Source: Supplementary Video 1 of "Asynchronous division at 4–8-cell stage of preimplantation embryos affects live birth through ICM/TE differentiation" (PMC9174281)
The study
The authors film mouse embryos made by in vitro fertilisation from the zygote onwards, transfer single blastocysts into pseudopregnant females, and look for features of early development that differ between embryos that are born and those that are aborted. They also examine the timing of cell divisions, the flattening of blastomeres against each other (compaction), and cell fate.

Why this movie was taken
It is an example of one embryo from the live-imaging series, used to look at compaction in individual blastomeres. ICR mouse zygotes were injected at the pronuclear stage with mRNA for histone H2B-mCherry, which labels chromatin. The single panel shows a grey transmitted-light image with a red overlay; the red is presumably H2B-mCherry, though the movie legend does not say so. Imaging was by confocal microscope at 37 °C. The printed clock runs from 5 h 39 min 59 s to 3 d 10 h 50 min 38 s over 464 frames, about 10 min apart; its zero point is not stated. Scale bar 50 µm.

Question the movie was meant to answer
When do the blastomeres of this embryo divide, and when and how does each of them flatten against its neighbours?

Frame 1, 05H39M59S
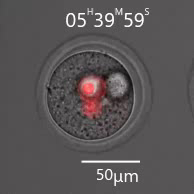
This is a fertilised mouse egg still at the one-cell stage, its maternal and paternal genomes probably held in separate pronuclei. H2B-mCherry, translated from the injected mRNA and incorporated into chromatin, marks two adjoining bodies near the cell centre, as expected once pronuclei have migrated inward and meet. The smooth, round cortex, about 75 µm across, shows no cleavage furrow, and the label shows no condensed metaphase plate, so the zygote appears to be in interphase. The upper body is larger and has an intense core inside a bright refractile ring. The core could be chromatin gathered around a nucleolar precursor, but a small unlabelled body lying over this pronucleus might brighten it like a lens; which parent it came from cannot be told here. The unlabelled sphere beside them is probably a polar body lying over the egg, extruded before the mRNA was injected. The zona pellucida, the glycoprotein shell around the egg, will hold the blastomeres together.

In mouse embryos generally, cleavage divides this cytoplasm without growth, maternal stores give way to zygotic transcription largely at the two-cell stage, and around the eight-cell stage E-cadherin adhesion and cortical actomyosin tension flatten the blastomeres together. Polarity and position then help separate trophectoderm from inner cell mass. Chromatin will time each division here, while cell outlines will show when each blastomere compacts.

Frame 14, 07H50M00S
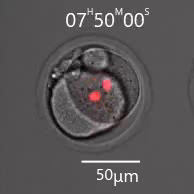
The zygote completes its first mitosis and cleaves to two cells. Between 05:59 and 06:19 the pronuclei lose their outlines and their chromatin compacts into two masses, so their envelopes have probably broken down. These masses are still separate at 06:19, touch by about 06:40, and by 06:50 form one oval of roughly 19 × 24 µm that is still a single mass at 07:40. In mouse zygotes, each parental genome first builds its own spindle and the two then align (PMC8563290). That could explain this stepwise meeting, though microtubules are unlabelled here.

By 07:50 the chromosomes have segregated into two compact H2B-mCherry masses and the cytoplasm has split, so anaphase and most of cytokinesis take no more than about 10 minutes after well over an hour of assembly and alignment. The broad oval was probably a metaphase plate seen nearly face-on, which would leave the daughters stacked along the viewing axis. Their overlap is therefore mostly projection, not compaction. The unlabelled sphere remains beside the embryo, supporting a polar body. A pale body that lay over one pronucleus has slid to the egg's margin, and a cluster of small vesicles now lies there, so it was probably a fragment outside the cell or part of the first polar body.

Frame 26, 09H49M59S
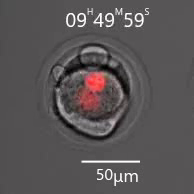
The two daughter blastomeres leave mitosis and rebuild interphase nuclei. Each compact H2B-mCherry mass, about 9 µm across at 07:50, rounds up and swells to roughly 16-18 µm. Most of this growth is over by about 08:50. Chromosomes are probably decondensing inside newly sealed envelopes, while nuclear pores import proteins and water follows. Patchy, weaker signal inside the brighter nucleus may mark nucleolar precursor bodies, which exclude much of the chromatin.

The sister nuclei start similarly bright, but one becomes dimmer and more diffuse. Greater depth and light scatter are the likeliest reason; unequal chromatin content or reporter is less likely, given their similar size.

The pair also turns within the zona: the exposed crescent of one blastomere shifts and narrows as the other covers it, and the nuclei draw closer in projection. This greater overlap is therefore not evidence of compaction. Neither cell divides again, and the embryo is now in two-cell interphase, when the mouse genome is known to activate.

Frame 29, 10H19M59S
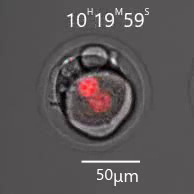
The two blastomeres stay in interphase but keep turning together inside the zona. Their nuclei remain round, about 17-20 µm across, and the line joining them swings through roughly 60° in projection within 30 minutes, while the exposed rim of the partly covered blastomere shifts around the same way. The presumed polar body stays put, so it is probably not carried along by either cell. Cytoskeletal relaxation after cleavage or passive settling could drive the turn; these frames cannot separate them.

The dimmer nucleus becomes brighter and better defined as the pair turns, which favours depth or focus over unequal chromatin content as the cause of its weak H2B-mCherry signal.

As the blastomeres draw away from one side of the zona, the small, largely unlabelled vesicles that have lain beside them since cleavage become fully exposed in the gap. The turn has therefore uncovered rather than shed them; they may be cytoplasmic fragments or remains of the first polar body. Neither blastomere shows compaction.

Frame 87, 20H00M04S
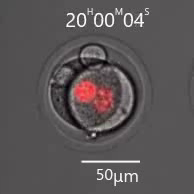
Both blastomeres stay in interphase for this whole stretch, now about 12 hours after the first cleavage. Neither nucleus condenses or loses its outline, and the brighter one swells only slightly, to roughly 18-19 µm. In other mouse embryos the second cell cycle has a short G1, an S phase of several hours and a long G2, with major genome activation under way in this stage. These cells have therefore probably replicated their DNA and entered G2, although H2B-mCherry shows neither replication nor transcription directly.

The dimmer nucleus looks increasingly speckled. Pericentromeric heterochromatin is known to gather into chromocentres late in the two-cell stage, but noise in a deep, weakly detected nucleus could look similar.

The pair's earlier rapid turning gives way to a slow drift of about 25°, and the visible blastomere outline becomes rounder, as if the cells have settled. The small vesicles beside them give way to one larger granular body, by fusion, clumping or movement out of focus. The rounded cell outlines show no sign of compaction.

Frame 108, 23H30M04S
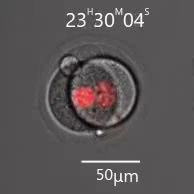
The embryo remains in two-cell interphase, nearly 16 hours after cleavage. Neither nucleus condenses into mitotic chromosomes, and the brighter one stays about 18 µm across. In other mouse embryos this stage often lasts around 20 hours, so both cells are probably in late G2. The dimmer nucleus now resolves into bright H2B-mCherry patches and darker gaps that recur over time. This makes real chromatin clustering, perhaps chromocentres around nucleolar bodies, more likely than noise, although the patches' heterochromatin identity is unproven.

The pair drifts again: the line joining the nuclei swings by about 35°, and the lower blastomere's exposed crescent widens. Overlap is therefore decreasing as the pair tilts. Both blastomeres remain rounded, with no sign of compaction.

The presumed polar body fades to a faint outline from 21:40. Since the zona loses contrast too, a focus change is likelier than lysis. The smaller granular body becomes rounder and sharper beside the intercellular cleft, so it too could be a polar body.

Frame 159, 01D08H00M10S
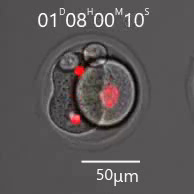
The first blastomere goes through its second mitosis while its sister has not yet divided, so the embryo is passing asynchronously from two cells to three. Until 06:40 both nuclei stay round and patchy, and they draw from about 16 to 25 µm apart as the overlap between the cells shrinks. This separation assigns the brighter nucleus to the lower blastomere, the one now dividing.

Its chromatin begins to condense at 06:50, loses its round outline by 07:00, and from about 07:10 forms a bright bar of roughly 10 × 20 µm that holds until 07:50. This is a metaphase plate seen edge-on, so the chromosomes spend about 40 minutes aligning and waiting. By 08:00 they have split into two compact masses about 40 µm apart, with a notch in the cortex midway between them. Anaphase therefore begins within the last ten minutes, and the notch fits actomyosin constricting a cleavage furrow; the inner side is hidden, so cytokinesis may be incomplete. The two-cell stage has lasted about 24 hours in this cell.

The sister's chromatin narrows and brightens over the same hour to a slightly irregular mass, so it is probably condensing too, about one step behind. Its rounded cortex shows no compaction. The fading polar body is sharp again, which argues against lysis.

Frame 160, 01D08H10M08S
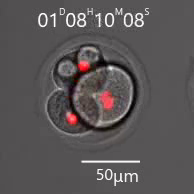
The first blastomere's cleavage furrow closes rapidly while its sister advances through mitosis, so the two cells are offset by less than one mitosis. In ten minutes the shallow cortical notch becomes a sharp cleft, and the lower daughter rounds up. The dividing cell's inner edge, visible through the overlapping sister, now indents opposite that cleft. Constriction from both sides fits a closing actomyosin ring, although final abscission cannot be seen. The compact H2B-mCherry masses move from about 41 to 46 µm apart, probably through late spindle elongation and separation of the daughters.

The sister's chromatin shrinks from an oval of about 15 × 20 µm to an irregular mass of about 11 × 16 µm. This favours condensation over reduced scatter as the reason for its earlier change, and suggests that its chromosomes are gathering toward a metaphase plate. The upper daughter looks smaller, but the sister and the polar-body-like spheres cover much of it, so unequal cleavage cannot be inferred. The deep cleft and rounded cells show no compaction.

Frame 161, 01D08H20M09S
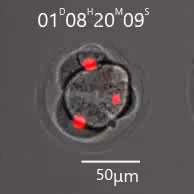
The first blastomere's two daughters are leaving mitosis, while the sister advances through its own. In the daughters, the H2B-mCherry masses swell from about 9 to 11-12 µm and move from 46 to 50 µm apart, as expected when chromosomes begin decondensing and nuclei re-form.

The sister's visible chromatin shrinks abruptly from about 11 × 16 to 7 × 9 µm and shifts some 8 µm toward one edge. It could be a compact metaphase plate seen from another angle, or one anaphase set whose partner lies out of focus. Beside it the cortex flattens, a notch appears, and a new crescent of cell protrudes from beneath. These favour division roughly along the viewing axis, but the crescent could belong to a shifted daughter of the first blastomere. Four cells therefore cannot yet be counted.

The sister now covers more of both daughters, and the polar-body-like spheres lose definition, so the group has probably turned or changed focus. This greater overlap and the flattened edge accompany mitosis and do not establish compaction.

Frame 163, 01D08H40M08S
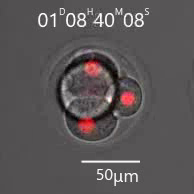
The sister blastomere completes its second mitosis, so the embryo very probably now has four cells, about 20 minutes after the first pair began separating. The crescent beside the sister grows into a rounded cell about 36 µm tall. The compact H2B-mCherry mass moves about 10 µm outward into it, then swells to about 12 µm as its nucleus probably re-forms. This identifies the crescent as the sister's daughter, and the earlier flattened edge as its cleavage furrow, so its anaphase was probably under way by 08:20. The other daughter fits the large overlying cell, where only faint, diffuse signal appears, probably from chromatin out of focus or scattered.

The first pair's nuclei enlarge to roughly 14-15 µm as chromatin decondenses, and one gains a paler centre, perhaps a nucleolar precursor. The two division axes look crossed, which could give a tetrahedral arrangement. Deep clefts and rounded cells show no compaction.

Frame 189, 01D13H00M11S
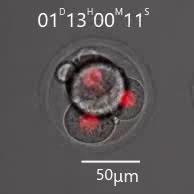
The embryo stays in four-cell interphase, more than four hours after the second round of divisions. The three clearly visible nuclei finish re-forming: the two belonging to the first pair reach roughly 15-16 µm, with much of the swelling done within the first hour or two. H2B-mCherry becomes patchy, and in the upper nucleus it surrounds a paler centre, fitting decondensed chromatin around a nucleolar precursor. None recondenses. Mouse four-cell stages commonly last about 10-12 hours, so S phase or G2 is plausible, though DNA replication is not reported here.

The overlying cell keeps its faint, diffuse label, supporting a fourth nucleus out of focus and a roughly tetrahedral arrangement. This cell drifts about 8 µm relative to the others, covering more of its sister while the upper nucleus slides farther beneath it. That overlap reflects slow turning or settling: exposed cortices stay round and the cleft remains deep, so there is no compaction. A presumed polar body reappears at the edge, probably uncovered by this shift.

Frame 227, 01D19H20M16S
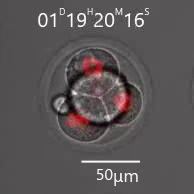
The embryo spends most of this stretch in four-cell interphase, now almost 11 hours after the second round of divisions, and its blastomeres rearrange without dividing. For about five hours they only creep. Then, mainly between 18:40 and 19:10, the upper blastomere swings out from beneath the overlying cell, exposing a broad rounded cap, while the overlying cell moves about 9 µm the other way, reversing its earlier drift. Its borders with the two other lower cells now form a Y seen through the overlying cell, whose faint central label fits a fourth nucleus out of focus. This strongly supports the tetrahedral arrangement.

Weak adhesion probably lets the cells roll into closer packing inside the zona, perhaps helped by cortical tension as mitosis approaches. The presumed polar body also slides along the embryo, mostly after 16:10.

At 19:10-19:20 the chromatin of two blastomeres loses its round outline: the upper cell's becomes a patchy ring of about 15 × 19 µm, and that of the lower cell farther from the right-hand blastomere stretches to an irregular 11 × 19 µm. Both cells are probably entering mitosis, although refraction at the overlying cell's edge could distort the outlines. The right-hand nucleus keeps its rounder interphase form. The Y marks ordinary contacts: outer cortices remain round and clefts deep, so compaction has not begun.

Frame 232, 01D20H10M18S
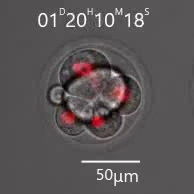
The first four-cell blastomere to divide completes its third mitosis, taking the embryo from four cells to five about 11 hours after the previous round. Its irregular H2B-mCherry mass, already condensing, narrows until 19:40, and by 19:50 it has separated into two compact sets about 28 µm apart. By 20:00 a deep furrow lies between them, so anaphase and most of cytokinesis fit within about 20 minutes. By 20:10 both chromatin masses have swollen to about 10-11 µm, probably as nuclei re-form, and their axis has swung roughly 35° as the daughters settle. A new boundary between them, visible through the overlying cell, extends the original Y.

The upper cell's chromatin shrinks to about 11 × 16 µm around a dark centre, and the overlying cell's faint label becomes patchy. Both may be condensing chromosomes. Rounded cells and deep clefts still argue against compaction.

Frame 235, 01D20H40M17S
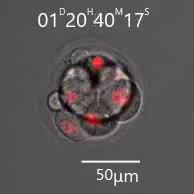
The embryo moves from five cells to six and probably toward seven as two more four-cell blastomeres divide. The upper cell's H2B-mCherry, still one mass at 20:20, is replaced by 20:30 by two compact masses about 34 µm apart, one at the embryo's edge and one seen through the overlying cell. Its anaphase therefore took less than 10-20 minutes. The earlier dark-centred mass was probably a prometaphase ring or a metaphase plate seen nearly face-on.

By 20:40 the overlying cell has widened from roughly 52 to 60 µm, and a deep cleft has cut in from one side, leaving two rounded lobes, as expected if an actomyosin ring is splitting it. Its chromatin is too faint to assign, so completed cytokinesis is unproven. The right-hand cell keeps a broader, diffuse signal and has not visibly divided.

The first pair's outer nucleus swells to about 15 µm as chromatin decondenses. The upper cell's cap withdraws beneath the overlying one, a rearrangement accompanying division; the fresh cleft and rounded lobes argue against compaction.

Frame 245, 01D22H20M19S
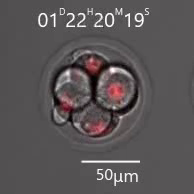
The overlying blastomere's division resolves into two cells, giving the embryo seven blastomeres. By 21:00 its lobes are separate rounded cells, about 30-33 µm across, with a deep gap between them, which supports completed cleavage. The right-hand blastomere has not divided: its single nucleus can be followed continuously from the four-cell stage and stays round, about 12-14 µm in its bright part, as the group shifts around it.

The blastomeres reshuffle mainly between 20:40 and 21:00. A rounded cell, probably the first pair's outer daughter, comes to lie over its lower neighbours; later shifts are slower. By 22:20 the right-hand crescent has largely withdrawn beneath the rounded cell there. Loss of mitotic rounding and still-weak adhesion could let the cells settle this way, although a focus change also alters their outlines.

The upper daughter's H2B-mCherry swells from about 10 to 13-14 µm and becomes patchy, as expected when chromosomes decondense after mitosis. Individual rounded cortices and deep clefts show that compaction has not begun, despite the tighter stacking.

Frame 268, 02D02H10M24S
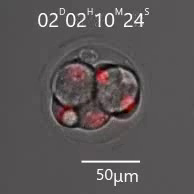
The right-hand blastomere, the last four-cell one, finishes its third mitosis, bringing the embryo most likely to eight cells. Its nucleus, followed continuously since the four-cell stage, stays about 15 µm across with a paler centre until about 00:10, then condenses to a bright mass of about 10 × 16 µm by 00:20. The chromatin remains one irregular body and by 01:10 is a ring of roughly 13 × 21 µm, probably chromosomes gathered on a plate seen nearly face-on. By 01:20 it has split into two compact sets about 19 µm apart, so mitosis takes about an hour before a rapid anaphase. The sets are some 28 µm apart at 01:30 and 32 µm by 02:10, swelling to about 11-13 µm, as expected when nuclei re-form. The furrow is hidden. This cell was about 16 hours old when it entered mitosis, roughly five hours later than its three cousins.

The upper blastomere slides beneath the left-hand cell, carrying its nucleus with it and uncovering the presumed polar body. The lower contour looks smoother, perhaps from closer packing, but the overlying cells remain round and distinct, so compaction is not established.

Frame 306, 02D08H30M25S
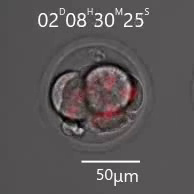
The blastomeres begin to flatten together at about the eight-cell stage, and then some round up again as the fourth round of divisions starts. From 03:10 to 05:30 the clefts along the lower side become shallow and the outer contour smooths, as expected if E-cadherin contacts are spreading. At 05:30-05:50 the chromatin of the upper-left cell and then the lower-left one condenses into irregular bars about 15 µm long, and over the same half hour deep clefts return between rounded lobes. In other mouse embryos, dividing blastomeres round up and bulge out of the compacted embryo (PMC2781390), so mitotic rounding probably undoes the early flattening here, although tilting may add to it.

At 06:20 the upper-left cell's chromatin splits into two sets about 18 µm apart and the cell stretches, and by 06:30 a boundary separates two daughters. The lower-left cell's chromatin stays condensed until about 07:00 and then changes abruptly to small compact spots, so it probably divides too, but its paired sets are not clearly resolved. The embryo thus has at least nine cells.

By 07:30 the cells have rolled into a new stack. Some neighbours now meet broadly: the lower cell looks flattened beneath the rounded right-hand one, and the left pair shares a smooth outer edge. These are candidates for local compaction. The two daughters of the late right-hand blastomere stay in interphase, one nucleus about 13-14 µm around a paler centre. The granular body emerges from among the lower cells, so it is probably a polar body or fragment, not a blastomere.

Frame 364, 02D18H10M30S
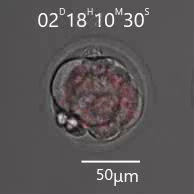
The embryo compacts into a morula while its fourth round of divisions continues. By 10:10 most blastomeres have spread over one another and closed their clefts; by 11:40 the upper pair meets along a broad contact under an almost continuous outer contour. E-cadherin adhesion and cortical actomyosin tension probably drive this, though neither is labelled.

The cells do not flatten together. The lower-right cell, which by its nucleus is probably a daughter of the last-dividing four-cell blastomere, still bulges at 10:10-11:10 and fits the contour only by about 11:40. It flattens late, as might be expected of a cell born about five hours after most others.

Three more divisions show as one chromatin mass splitting into two. The lower cell divides at 09:50, leaving one set about 23 µm inward of the other. The lower-right cell condenses at 12:50 and divides at 13:10, one set staying inside while the other enters a fresh bulge, which flattens again by about 15:00. Its likely sister divides at 14:40. The first two divisions could place daughters inside, but no fate marker shows this. Several ring-like nuclei are now about 10-12 µm across, smaller than the earlier 13-14 µm, although overlap prevents a count.

From about 15:20 a rounded mass 35-40 µm across stands out over the centre, perhaps an overlying cell rounding for division, and outer lobes return. By 18:10 the morula measures about 78 × 72 µm, up from 69 × 63 µm at 11:40, so packing has probably loosened. The unlabelled left crescent could be cytoplasm, and does not establish a blastocoel.

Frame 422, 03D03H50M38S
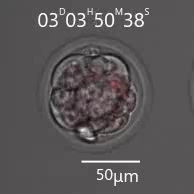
The morula keeps dividing into smaller cells without settling into a smooth ball or opening a clear blastocoel. By 00:40-02:10 many ring-like nuclei, about 10 µm across, crowd the embryo, slightly smaller than before. It has probably passed 16 cells, although overlap prevents a count. A compact H2B-mCherry spot persists from about 00:30 to 01:30 and could be mitotic or condensed dying chromatin.

The contour is fairly smooth at 21:20, but from about 23:30 shallow notches separate several broad outer lobes, and they persist at 03:50. At 02:30-03:10 the borders between cells also stand out sharply before fading again. Mitotic rounding, tension in the outer cells or turning could cause this; the cells remain closely packed, so full decompaction is unlikely. The pale upper-left lobe later shows granules and an adjacent nucleus, favouring nucleus-free cytoplasm over a blastocoel. The large round outline at 19:50 encloses granular material and is gone later, so it was probably overlying cells.

H2B-mCherry fades in most cells but stays brighter on the right, probably through dilution of injected mRNA and protein, with bleaching or depth contributing. Descendants of the late-dividing blastomere lay on this side, so fewer divisions could also leave them less diluted. The embryo, about 73 × 68 µm, has not expanded.

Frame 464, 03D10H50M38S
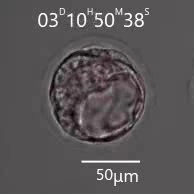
The morula becomes a blastocyst: the embryo opens one fluid-filled cavity and pushes most of its cells to the opposite side. No cavity is clear at 07:20. A slit about 16 µm long appears near the lower-right wall at 07:40, widens to about 14 × 20 µm within ten minutes, reaches 28 µm by 08:30 and spans roughly 50-55 µm by 10:50. The embryo widens more slowly, from about 73 µm at 08:30 to 82 µm, so the cavity first grows largely by displacing cells, then by inflating the whole embryo.

In other mouse embryos, tight junctions seal the outer epithelium while Na⁺/K⁺-ATPase sets up the ion gradient that draws water inward (PMC3162003). Pressure probably stretches the thin wall here, presumably mural trophectoderm, and smooths the lobes still notched at 08:30. The crowded cells opposite probably include the inner cell mass, though no fate marker shows this.

Just before this, between about 06:30 and 07:20, a pale lobe bulges from the upper right of the morula. It then flattens under the zona as the embryo fills, and a pale crescent remains there. The lobe could be a cell left out of the epithelium, a large bleb or a rounded outer cell; no nucleus identifies it. H2B-mCherry is now too faint to count nuclei or time divisions.

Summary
The embryo divides its zygotic cytoplasm into smaller cells without net growth, binds them together, and then pumps in fluid. H2B-mCherry chromatin separates in the first mitosis by 07:50. After about 24 hours at the two-cell stage, the blastomeres divide at about 1 d 08:00 and 08:20. The third round is less synchronous, running from 1 d 19:50 to 2 d 01:20, and probably gives eight cells. Until then the blastomeres stay round and roll within the zona, as expected if adhesion is weak.

Neighbours flatten together at 2 d 03:10-05:30, then round up as the fourth round starts; its visible divisions run from 06:20 to 14:40. The embryo compacts from about 10:10 to 11:40, probably through E-cadherin adhesion and actomyosin tension, neither of which is labelled. Lobes return from about 15:20, and further divisions probably take the morula past 16 cells by 3 d 00:40. A cavity appears at 3 d 07:40 and spans 50-55 µm by 10:50. Ion-driven water entry across a sealed epithelium probably inflates it, making a blastocyst. Cell fates are not marked.

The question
The movie answers this partly. Division timing is clear through the second round, where chromatin splits and furrows close (07:50; 1 d 08:00-08:40), and mostly clear in the third (1 d 19:50, 20:30, about 20:40-21:00; 2 d 01:20), although the overlying cell's chromatin was too faint to follow. In the fourth, splits show at 2 d 06:20, 09:50, 13:10 and 14:40, with a probable one near 07:10; the others are hidden, and later divisions cannot be assigned.

Compaction is clear for the embryo as a whole: round cells with deep clefts at 1 d 22:20 become a nearly continuous outline by 2 d 11:40. It is delayed in some cells. The lower-right cell, probably a daughter of the last-dividing four-cell blastomere, still bulges at 11:10, after most neighbours have flattened. Overlap, turning and the lack of a membrane marker prevent a time for each blastomere.

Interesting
1. The zygote's two chromatin masses condense separately and meet only by about 06:40-06:50, some 20-30 minutes after condensing. This fits separate parental spindles that later align, as known in mouse zygotes (PMC8563290). I am moderately confident of the separation, but the spindles are a guess. Labelled microtubules and parent-specific chromatin marks would test it.

2. One blastomere divides about five and a half hours after the first of its four-cell cohort, whereas the two-cell sisters differed by about 20 minutes. Its nucleus can be followed throughout, and its probable daughters are also the last seen to divide in the fourth round (13:10 and 14:40); one of them compacts late. A slow lineage may therefore delay its own compaction. Slow replication, a checkpoint delay or normal variation could cause it. I am confident of the late division, moderately so of the daughters. Three-dimensional lineage tracking with replication and DNA-damage reporters across many embryos would test it.

3. Blastomeres flatten, separate and flatten again, and the first separation (2 d 05:30-06:20) coincides with condensing chromatin in two cells and a division. Mitotic rounding probably pulls contacts apart, as seen in other mouse embryos (PMC2781390). My confidence is moderate, because tilting can mimic both. Three-dimensional imaging of membrane, E-cadherin and myosin, with and without a brief mitotic block, would separate these causes.

